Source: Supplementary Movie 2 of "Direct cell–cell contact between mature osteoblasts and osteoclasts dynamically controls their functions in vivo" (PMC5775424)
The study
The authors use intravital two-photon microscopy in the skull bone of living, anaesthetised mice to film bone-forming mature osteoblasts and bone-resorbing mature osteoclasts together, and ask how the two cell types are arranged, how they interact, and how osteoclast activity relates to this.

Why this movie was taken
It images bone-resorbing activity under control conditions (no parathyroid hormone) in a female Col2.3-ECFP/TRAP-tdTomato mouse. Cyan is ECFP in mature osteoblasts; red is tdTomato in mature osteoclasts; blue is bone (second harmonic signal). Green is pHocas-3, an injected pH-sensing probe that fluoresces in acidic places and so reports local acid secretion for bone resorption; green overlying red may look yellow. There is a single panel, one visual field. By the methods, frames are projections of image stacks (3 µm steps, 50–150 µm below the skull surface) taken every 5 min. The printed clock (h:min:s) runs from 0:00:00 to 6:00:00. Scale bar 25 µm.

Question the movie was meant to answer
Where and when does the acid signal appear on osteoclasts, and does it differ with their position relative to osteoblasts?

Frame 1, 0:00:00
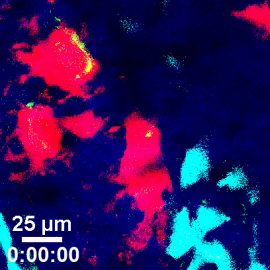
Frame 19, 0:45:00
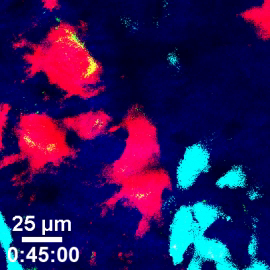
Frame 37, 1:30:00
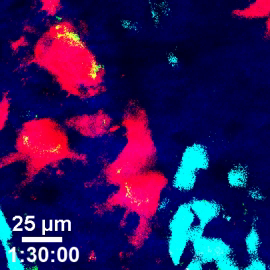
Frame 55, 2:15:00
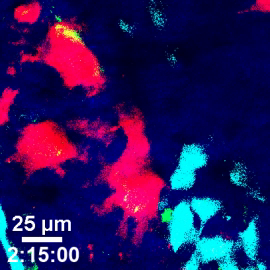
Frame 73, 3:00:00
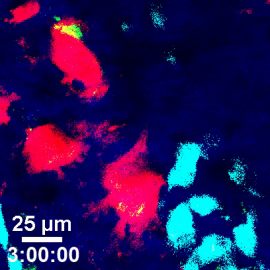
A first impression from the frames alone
A tiny tdTomato-positive remnant stays fixed for about four hours, then the far osteoclast's process grows onto it. Seen: a speck a few micrometres long keeps nearly the same place from 0:00 to about 3:55, while the small osteoclast fades around it and the near cell's arm retracts. At about 3:55-4:15 the far osteoclast's acid-free process reaches this spot, and the speck can no longer be told from the process. Inference: the process may retrieve or fuse with a left-behind fragment, follow a track, or cross it at another depth. Osteoclasts enlarge by fusion (established), but targeting of an anchored remnant would be worth testing.

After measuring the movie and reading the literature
Bone cell arm overruns a fixed red speck
In one movie of living mouse skull, a 5-micrometre red speck stays fixed relative to the bone for nearly four hours until a bone-eating cell's arm grows onto its position and past it, and a bright peak stays there afterwards, so the speck does not appear to be carried away; whether the two really touch is unknown.

What cannot be settled comes first. The movie is a maximum projection, there is one encounter, and osteoclasts share one label. Contact, fusion, transfer of contents and targeting are therefore untested.

What is seen is solid. A red speck about 5 x 2.5 µm is present in 47 of 47 time points before the far osteoclast's process arrives. It follows the bone: corrected for residual drift, its start and end positions agree within a fraction of a pixel. Around it the small osteoclast fades and the near osteoclast's arm withdraws. The far process closes a gap of about 8 µm at 3:40 to 3 µm at 3:50, joins the speck in projection at 3:55-4:05, and is well past it by 4:15.

The first reader's last step fails. After arrival a red peak remains within about 1 µm of the speck's position in 86-100% of time points. The same test at control sites inside red cells gives 14-19%. Averaged images show the same tilted core until 4:50. Three measurements pull the other way: from 5:00 the core is no brighter on average than the process beside it, template matching collapses after arrival, and 2-3% of nearby pixels are as persistent. So a fixed peak persists, but a separate object is readable only to about 4:50. The speck does not appear to be carried off; fusion in place remains possible.

Was it a target? Only 3-4% of points at the same distance were covered by 4:00-4:15, but 24-27% in the sector the process was already entering. The process was moving into space freed by other cells, which could explain the hit. In Movies 7 and 8, none of five isolated specks was reached; four of these five hardly moved, and one shifted 1.7 px. Movies 9 and 10 were too crowded to score.

What the speck is remains inferred. It is already isolated in the first frame, so 'remnant' is an assumption. Supplementary Fig. 5 shows small autofluorescent spots overlapping tdTomato emission. Unmixing should remove these, but such a particle cannot be excluded.

The paper uses this field in Fig. 2; the process is visible at 320 min in Fig. 2f, and neither speck nor encounter is marked or, in the passages read, discussed (Fig. 6). The nearest paper opened reports refusion of motile osteoclast daughters and vanishing apoptotic fragments in vivo; what is left as new is one projected encounter with a fixed, lasting speck.

Verdict: true fixed speck, true overlap, no removal seen, mechanism open, modest interest.

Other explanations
1. Process passes at another depth, no contact (about 15%). For: projection of a deep stack in 3 µm steps; the peak stays in place. Against: nothing testable in 2D.
2. Static autofluorescent or poorly unmixed particle (about 12%). For: static; Supp. Fig. 5f-k shows small autofluorescent spots whose emission overlaps tdTomato. Against: spectral unmixing was applied; green is near zero at the speck (about 5).
3. Fusion with an anchored remnant, in place (about 10%). For: joined shape; core brightness 126 to 183 after joining. Against: peak position kept; overlay explains the brightening; no label of contents. Retrieval with removal of the speck is contradicted by a check.
4. The speck guides or anchors the process (about 8%). For: process turns rightward at the speck and later nears a faint spot left by the near arm around y148,x145. Against: that spot's peak wanders several pixels; n=1; shared vacated path.
Noise, a splice or a burned-in mark is excluded: the speck moves with the bone.

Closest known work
Nearest: PMC7938889 (opened, passages). Intravital imaging of osteoclasts joined by processes, with fission into motile osteomorphs that fuse with neighbouring osteoclasts under sRANKL; laser-induced apoptotic fragments under 5 µm are rounded, non-motile and eventually disappear. Same: small non-motile osteoclast fragments and refusion in vivo. Different: our speck is elongated, lasts through a six-hour movie and is overrun by a process; no such event was in the passages read. Left as new: one projected encounter of a process with a bone-fixed speck.
PMC6221100 (opened, passages): cultured osteoclasts, fusion mostly between partners of divergent motility, 6.7% through tube or filopodial tips. Different: whole nucleated cells in vitro.
PMC7554939 (opened, passages): review of actin linkages before osteoclast fusion; no report of cell fragments in the passages read.
PMC3827903, PMC9786993, PMC10978898: not opened, abstracts only, leads.

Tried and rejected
Centroid tracking after 250 min jumped to other lobes; replaced by averages and the matched peak-position test. Template matching failed after arrival: this counts against a clearly separate object, but the test also responds to changed surroundings. Whole-image phase correlation gave drift driven by cells; bone-only windows were used. The first chance estimate had labelled speck and far cell as one object; redone in a check. The earlier statement that all five specks in Movies 7 and 8 are bone-fixed was narrowed to four of five after measuring. The second persistent speck in the main movie (y255,x120) halves in contrast by the end, so not all such specks are stable. A second encounter with the near arm's faint remnant was not established.

